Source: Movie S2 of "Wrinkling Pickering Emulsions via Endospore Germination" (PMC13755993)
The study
The authors use dormant bacterial spores to coat oil droplets, then give nutrients to trigger germination and follow the spore-covered interface. Flat spore layers in a Langmuir trough let them set the starting coverage.

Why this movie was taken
It follows one flat layer at the highest starting coverage tested (100%ϕ*, the reference coverage set with the trough barriers). Spores of B. subtilis 168mKate2 were spread between hexadecane (above) and water (below); the water was then exchanged to give 30 g/L tryptic soy broth (TSB) and the trough was set to 35°C, which took about 1 h to reach. Single-panel brightfield view from an upright microscope, 20× objective; no fluorescence is shown. Elsewhere in the paper, dormant spores look dark in brightfield and germinated ones transparent. The printed clock counts minutes after adding TSB and starting heating: 76 to 98 min, one frame every 2 min, 12 frames, drift-corrected. Scale bar 20 µm. The few dark rings are not identified.

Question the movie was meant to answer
Does the appearance or arrangement of the spore layer change during incubation with nutrients, and if so when, where and how?

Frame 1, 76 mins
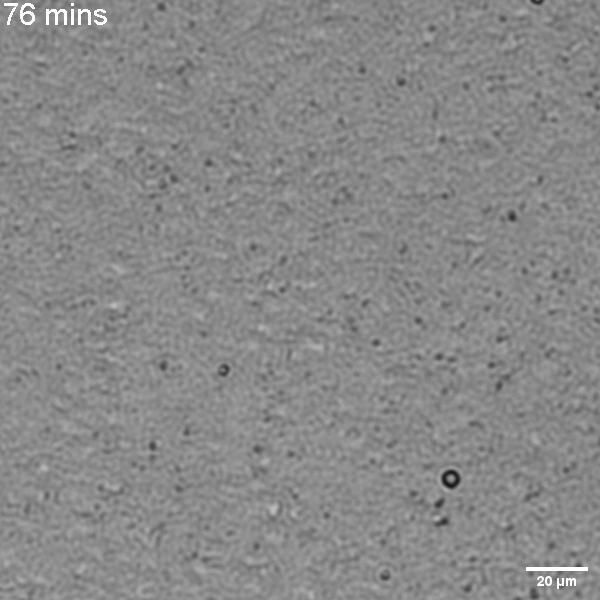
The system is a single layer of Bacillus subtilis spores held by surface tension where hexadecane meets water, with each proteinaceous spore surface touching both liquids. A dormant spore keeps its core dehydrated and loaded with calcium-dipicolinate (Ca-DPA), inside a peptidoglycan cortex and protein coat. That dense core bends light strongly, which gives the contrast here. From other work, nutrients such as the L-alanine in TSB diffuse to germinant receptors in the inner membrane. The spore then releases ions and Ca-DPA, lytic enzymes digest the cortex, and the core takes up water and swells, so its refractive index falls. The experiment asks whether waking spores change the look or packing of a crowded layer.

At 76 min, TSB has been present throughout and the trough has been near 35°C for only about 15 min. Small dark bodies of spore size, single or in small clusters, lie scattered through a faint, fine-grained background. The dark ones are probably still dormant. The grain may be packed spores that are poorly resolved or already germinated, and one frame cannot separate these. No elongated rods or chains are evident, so outgrowth is not apparent, and no large crack or fold breaks the layer. The ring-shaped objects remain unidentified.

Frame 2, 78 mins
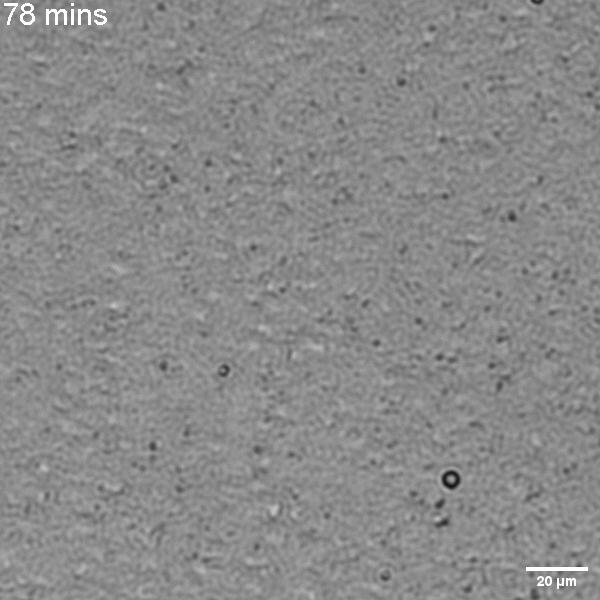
The spore layer shows no visible germination step in these two minutes. The recognisable dark spores and small clusters keep their darkness and their places relative to one another to within about 0.1 µm, and none clearly fades, swells or elongates. In other studies, once a B. subtilis spore starts to germinate its refractive drop takes only about 3–5 min (PMC3607599), so these dark spores are probably still in the variable lag before commitment, or responding poorly to the nutrients. The coarse shading between them is slightly stronger than at 76 min, by about 7% and across the whole field, which one step cannot explain.

The steady arrangement also says something about the layer. A free micrometre-sized particle at a fluid interface should wander several micrometres in two minutes, and drift correction would not hide such relative motion. The spores are therefore probably caged by neighbours or held by capillary attraction. Many faint background marks also persist, which favours a packed layer over random noise, but does not show whether those spores are dormant or germinated.

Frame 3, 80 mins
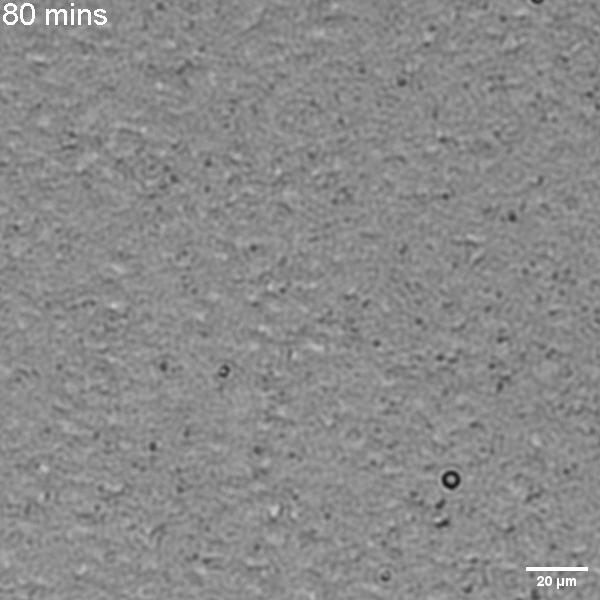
The spore layer is slowly gaining coarse shading while its dark spores stay as they were: none clearly loses its contrast, swells or elongates, and the pairs and small clusters keep nearly the same spacing and orientation. The pale and dark marks between them, several micrometres wide, strengthen by about 5% in every part of the field, the second such rise in a row. They follow a fixed pattern, so this looks like gradual relief or a slow focus change rather than random flicker.

Four minutes without a visible transition among more than a hundred dark spores means that few, if any, are committing now. In other B. subtilis populations germination is staggered, and a "superdormant" fraction that responds very poorly carries less of some germinant receptor proteins (PMC3994143). These spores could be such a remainder, or the whole layer could still be waiting; the unresolved background does not decide between them.

The retained arrangement strengthens the case that the spores are mechanically trapped in a solid-like layer. That layer stretches very slightly, by about 0.1% in this interval, too little to see by eye.

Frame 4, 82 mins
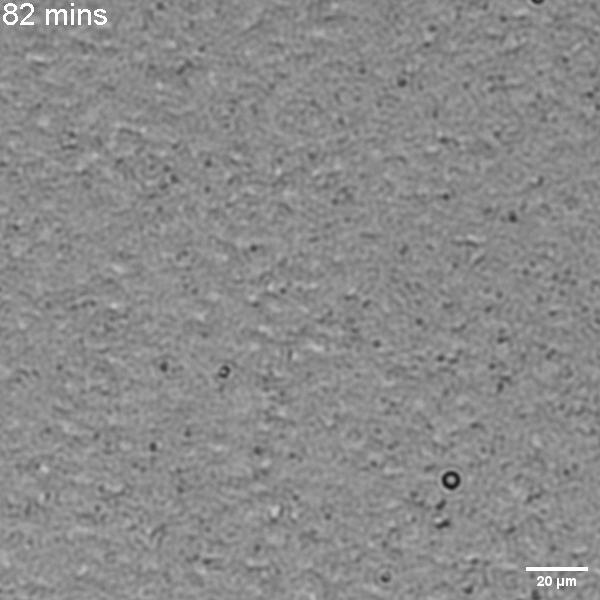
The spore layer keeps its dark spores but goes on building up broad, faint relief-like shading. The dark spores, including the close pairs and short clusters, keep their contrast, spacing and orientation, and none clearly turns transparent or grows into a rod. The pale patches and dark edges between them strengthen by another 4–5% across the field, about 18% in six minutes, and each stays in its place.

The layer has now gone six minutes without a recognisable Ca-DPA release and core hydration step, after roughly 20 min near 35°C. Nutrient delivery is unlikely to be the limit, because small amino acids cross the spore coat quickly. The delay more probably lies in receptor triggering or commitment in the spores that are still dark, though germination among the unresolved spores could be missed.

Marks wider than a spore suggest that the sheet itself is bending gently. Swelling of unresolved spores in a crowded layer could do this, as could peptides from the TSB adsorbing between spores; a small focus change could also add to it. The nearly fixed spacing still fits a jammed layer.

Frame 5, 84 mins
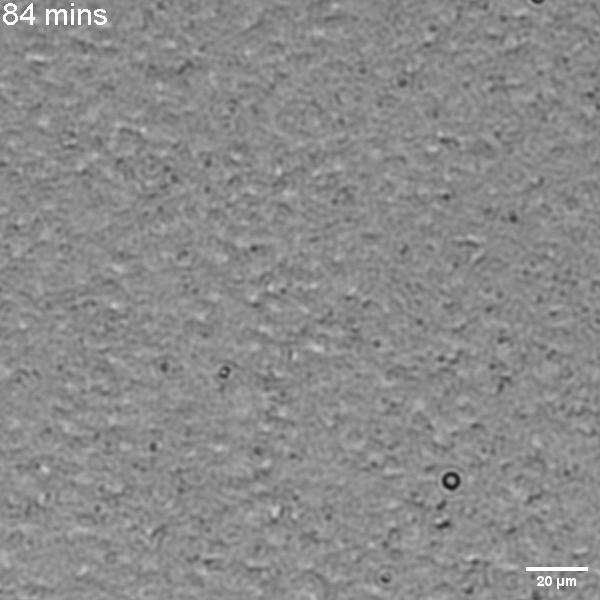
The spore layer's coarse shading strengthens again, by about 8% across the whole field, while no spore shows a clear germination step. The dark spores stay dark, and the pairs and short clusters keep their spacing. Some small dark spots now run into a curved dark edge instead of standing alone, as in the right member of the close pair above the large ring. That changes how a spore looks without requiring Ca-DPA release, because a tilted or bent sheet refracts light around it.

Eight minutes without a transition shift attention to the spores that are not distinct. This field is roughly 200 µm across, and a dense layer of micrometre-sized spores would hold thousands or more, yet only dozens to perhaps a few hundred stand out as dark. The conspicuous spores are therefore probably a minority. Most of the layer may already have germinated and turned transparent before filming began, leaving slow responders behind, or may be dormant but too poorly resolved to see. Either majority could carry the slow change in relief.

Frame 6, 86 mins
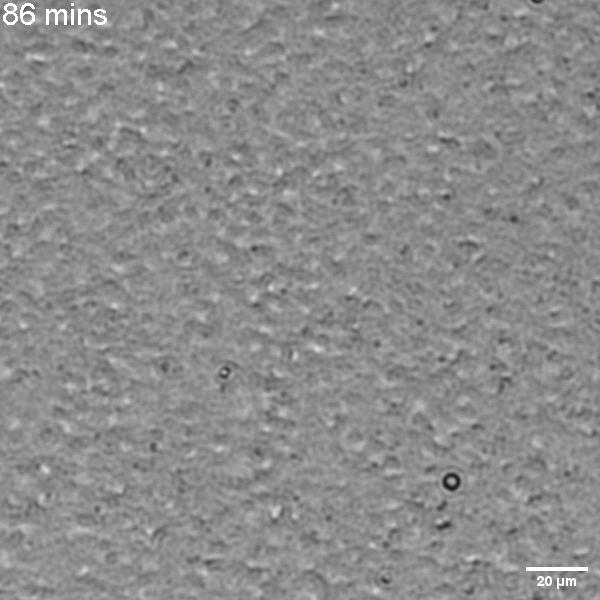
The spore layer makes its clearest change in appearance so far, while its arrangement stays fixed. Pale patches and curved dark edges several micrometres wide become bolder everywhere, by about 18% in two minutes, over the same pattern that was already present. They are wider than single spores, so the sheet is probably becoming uneven in height, with each slope or bump bending the light. Swelling of germinated spores that cannot spread sideways could push a crowded layer into such relief.

Several small dark spores stand out less, including one member of the close pair above the large ring, but most are still there as dark spots or as part of a dark edge. Staggered Ca-DPA release would erase spores one by one and is not needed to explain this. The centre of the large ring brightens at the same time, so a focus or height shift of a micrometre or two probably contributes to this jump; the ring's outline hardly changes, which argues against a large one.

The remaining spores keep their spacing, and none clearly forms a rod, so outgrowth is not apparent.

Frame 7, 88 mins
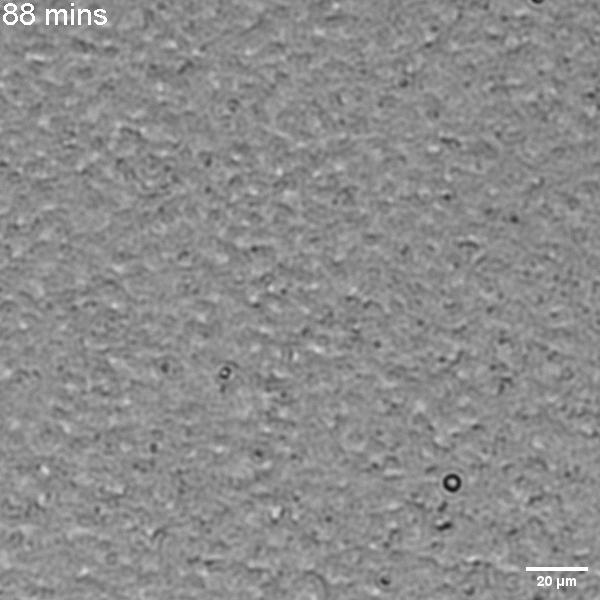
The spore layer pauses: the relief-like shading that jumped at 86 min neither grows nor reverses over these two minutes, so whatever produced it has held. No additional dark spore clearly turns transparent, and the dark cluster below the large ring and the scattered single spores keep their contrast. One spore well to the left of the ring looks slightly darker than before. Germination cannot explain that, because a spore that has lost Ca-DPA and hydrated its core does not become dense again within minutes, so small height changes of the sheet or focus probably shift the contrast of single spores.

The large ring slides about 0.4 µm, twice as far as the spores around it, so it is probably not locked into the sheet and may be a droplet or bubble resting against it. The spores themselves keep their arrangement and none clearly elongates. The layer therefore still behaves like a jammed sheet, now with more relief than at the start and without visible outgrowth.

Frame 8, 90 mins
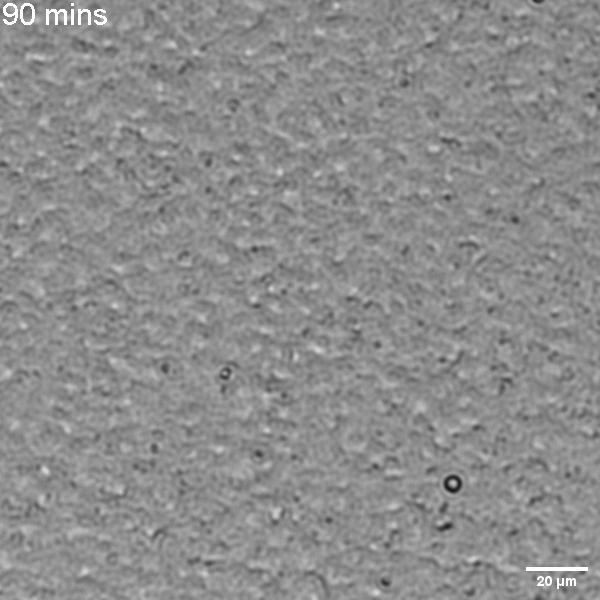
The spore layer stays nearly as it was: between 88 and 90 min no dark spore clearly turns transparent, and the single spores and the short dark cluster below the large ring keep their places. The relief-like shading that jumped at 86 min has now lasted four minutes and strengthens only by a further 2–3%. The large ring looks much the same throughout these four minutes, so a continuing focus drift is not needed to keep it there, and the sheet probably is more uneven than at the start.

The cluster below the ring has a rod-like outline, about 5 µm long. It measures only about 12% longer than at 76 min and has darkened as well, so bending of the sheet around it could account for the difference. A B. subtilis cell growing in dilute TSB doubles in about 24 min (PMC3607599) and would have added roughly half its length, so this is more likely a few adjoining spores than a freely growing cell. The absence of clear rods elsewhere does not rule out germination, because in other work germinated spores rebuild metabolism and protein synthesis for tens of minutes before elongating.

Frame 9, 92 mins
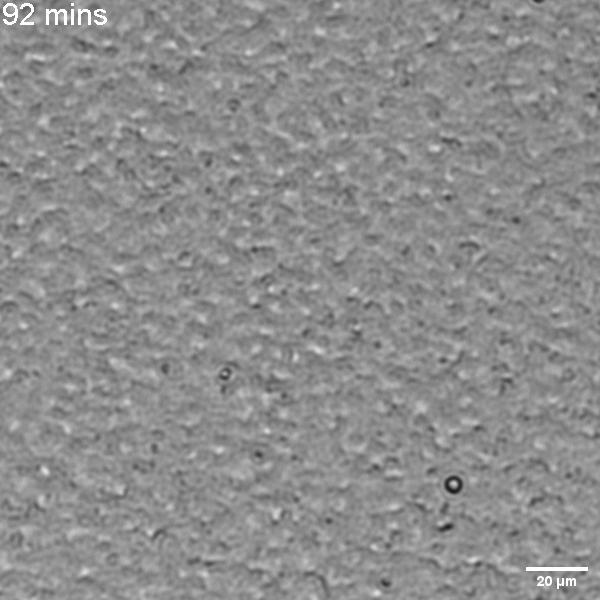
The spore layer's relief grows again, after the pause from 86 to 90 min: pale crescents and curved dark edges strengthen by about 10% between 90 and 92 min, in every part of the field. The large ring's outline and centre barely change, so this step is harder to put down to focus than the one at 86 min. The marks keep their places, so an existing pattern is deepening. Further swelling of germinated spores in a crowded sheet is a plausible cause; adsorbed TSB peptides are another.

A few small single spores in the middle of the layer look marginally paler, but no spore clearly completes the drop in refraction expected from Ca-DPA release and core hydration. The lower dark cluster below the large ring stays dark, while the short one between it and the ring has become fainter.

These spores have now spent about half an hour near 35°C in rich medium. Those still dark may be slow or superdormant, and contact with oil could also hinder their response, though this movie cannot test that. No crack or large rearrangement appears, and no clear rods, so outgrowth is still not evident.

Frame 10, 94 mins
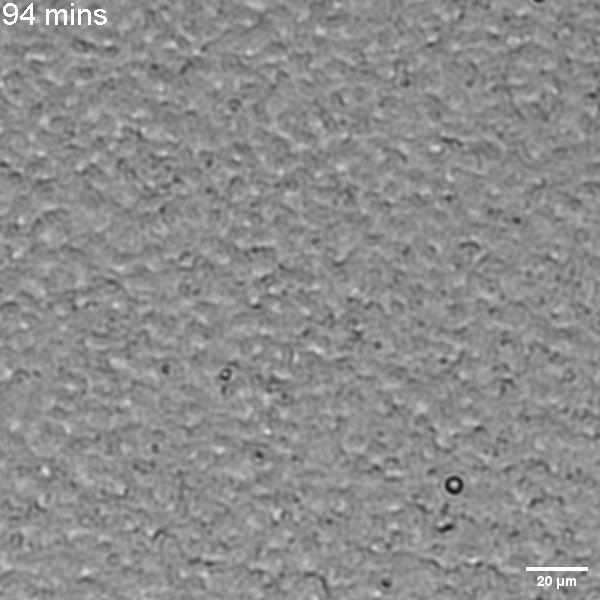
The spore layer shows no new germination step between 92 and 94 min; its arrangement is unchanged and its relief pauses again at the higher level reached at 92 min. The small single spores in the middle of the layer that looked marginally paler at 92 min are, if anything, slightly darker now, as is the lone spore beside the small ring. A core that has lost Ca-DPA and hydrated would not turn dense again, so that paling was not germination. Small height or focus changes of the interface probably explain it.

The pale marks and short curved dark edges around these spores also persist. Many span several micrometres, wider than a single spore, and many are pale on one side and dark on the other, as the slopes of a gently bent sheet would be. Groups of transparent germinated spores could lie within this relief, but brightfield alone does not show them. The relief has risen in steps with pauses between, so it may be yielding in bursts, or small focus steps may ride on a smoother rise. There are still no clear rods or rearrangement.

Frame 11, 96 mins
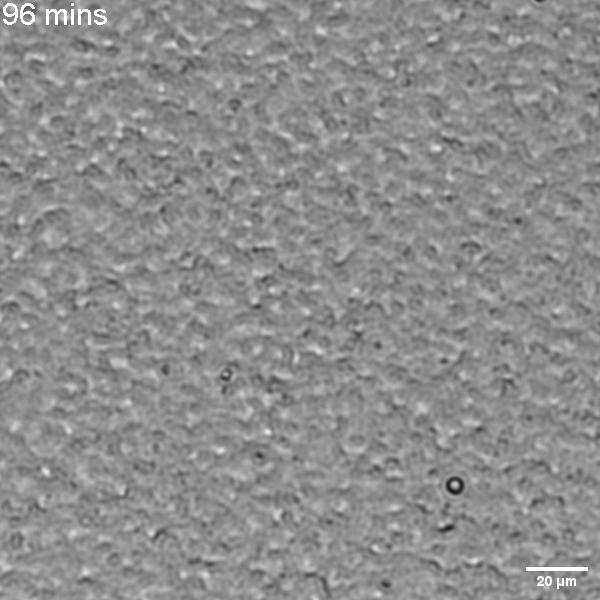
The spore layer's relief deepens in another step: between 94 and 96 min the several-micrometre pale marks and curved dark edges strengthen by about 14% in every part of the field, the largest rise since 86 min. The pattern stays in place, for example the pale crescent left of the large ring, so existing slopes are becoming steeper. Ca-DPA release would erase dark spores one by one, so it does not directly explain broad shading strengthening around spores that stay dark. Swelling of already germinated spores in a confined sheet could deepen the relief, and adsorbed TSB peptides could stiffen or load it; both are guesses. The large ring's appearance hardly changes, so a focus shift large enough to do this alone is unlikely.

The lone spores left of the large ring, the close pairs and the lower cluster below it stay dark and in place. Some dark spots are now drawn out into edges, which could hide short rods, but none clearly lengthens into one.

Neighbours keep their order, with only about 0.1% stretch in these two minutes, so there is no visible in-plane rearrangement, and outgrowth is still not evident.

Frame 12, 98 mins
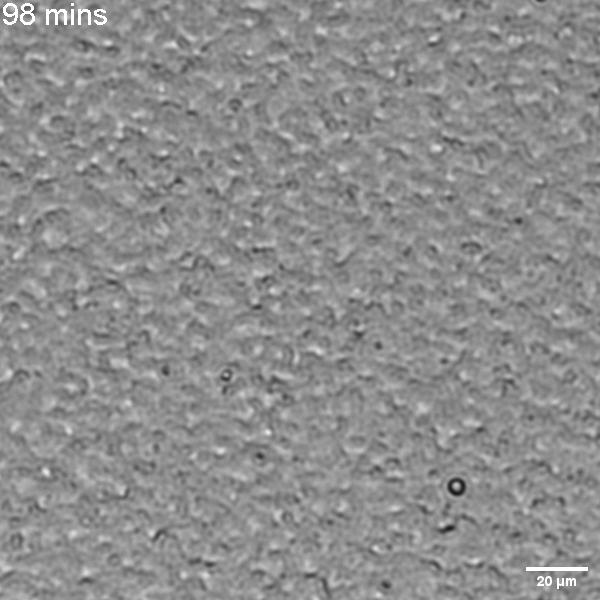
The spore layer ends the movie as a cohesive but visibly uneven sheet. Between 96 and 98 min the isolated dark spores, the close pairs and the broader pale crescents keep their places and, within flicker, their contrast, so the relief that deepened at 96 min pauses.

The large ring shifts by roughly 0.7 µm, its biggest step, while the spores around it move about 0.2 µm. It is therefore probably not locked into the sheet, and may be a droplet or bubble resting against it.

Over 22 min the coarse shading has about doubled across the field. The same pattern has deepened in place, which fits a crowded sheet that slowly buckles or wrinkles; swelling of germinated spores is a plausible driver that brightfield does not show directly. Almost all the spots that were dark at 76 min can still be found, many now merged into curved edges, so no wave of dark spores turning transparent is seen. Most of the layer may have germinated before 76 min, or may remain dormant but unresolved; images from before TSB was added would help decide. Crowded neighbours or adsorbed peptides probably hold the arrangement together.

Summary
A dormant *B. subtilis* spore looks dark because its core is dry and rich in Ca-DPA. On germination it releases Ca-DPA, digests its cortex, hydrates and swells, so it becomes transparent. At 76 min the layer shows scattered dark, spore-sized bodies in fine grain, with only a few pale marks. Pale patches and curved dark edges then strengthen over the whole field from the first minutes, with larger steps at 86, 92 and 96 min and pauses between. By 98 min their contrast has about doubled and the layer is a mottled sheet.

The same pattern grows in place, with a typical spacing of about 6–13 µm, several spore widths. The sheet is therefore probably buckling or wrinkling out of plane. Swelling of germinated spores in a crowded layer would produce such compression, but no spore is seen to swell. The dark spots do not vanish: of about 140 followed from 76 min, some 95% are still detectable at 98 min, though many have merged into curved edges. The layer stays continuous, with no large crack, gross rearrangement or recognisable rods.

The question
Yes for appearance, largely no for arrangement. A relief-like texture appears gradually and nearly uniformly across the field: compare 76, 86 and 98 min. It is already rising between 76 and 78 min, so its onset may precede the movie. Neighbours keep their order.

Focus is the main alternative. The large ring changes slightly up to 86 min, as a focus shift of a micrometre or two would do, and hardly afterwards, while the texture grows by another 30%; focus alone is therefore an unlikely explanation. In the paper's focus stack of a monolayer at 108 min, light and dark patches swap on either side of focus, as expected for a transparent, uneven sheet that acts like small lenses. Dark spots are still plentiful near focus there. The link to germination remains an inference, because single transitions are not resolved, the starting state is not shown and there is no control without nutrients.

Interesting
1. The relief keeps its pattern while it deepens, which is how a compressed elastic sheet behaves once a buckling pattern is set. The texture growth is certain and relief is likely; the source of compression is uncertain. Swelling, adsorbed TSB peptides or early outgrowth may contribute. Test with focal stacks over time or interferometry, using germination-defective spores in TSB.

2. Many bodies stay dark to 98 min, including the lower cluster below the large ring and the lone spore left of the small ring. They may be superdormant spores, though debris is possible. The short body between ring and cluster instead fades steadily, which could be germination or tilt. Confidence is low. Track them for longer, add a stronger germinant mixture, and stain for hydrated cores.

3. The layer also stretches slightly in its plane: distances between landmarks grow by about 0.8% in one direction and 1.2% in the other over 22 min, at a fairly steady rate. Ring spacing in the focus stack does not change with focus, so a magnification change is unlikely. Swelling is one explanation, flow or barrier movement another; confidence is moderate for the stretch and low for its cause. The large ring moves about 3.4 µm, roughly 1 µm more than the spores around it, so it is probably loosely attached. Test with tracer beads and a wider field.

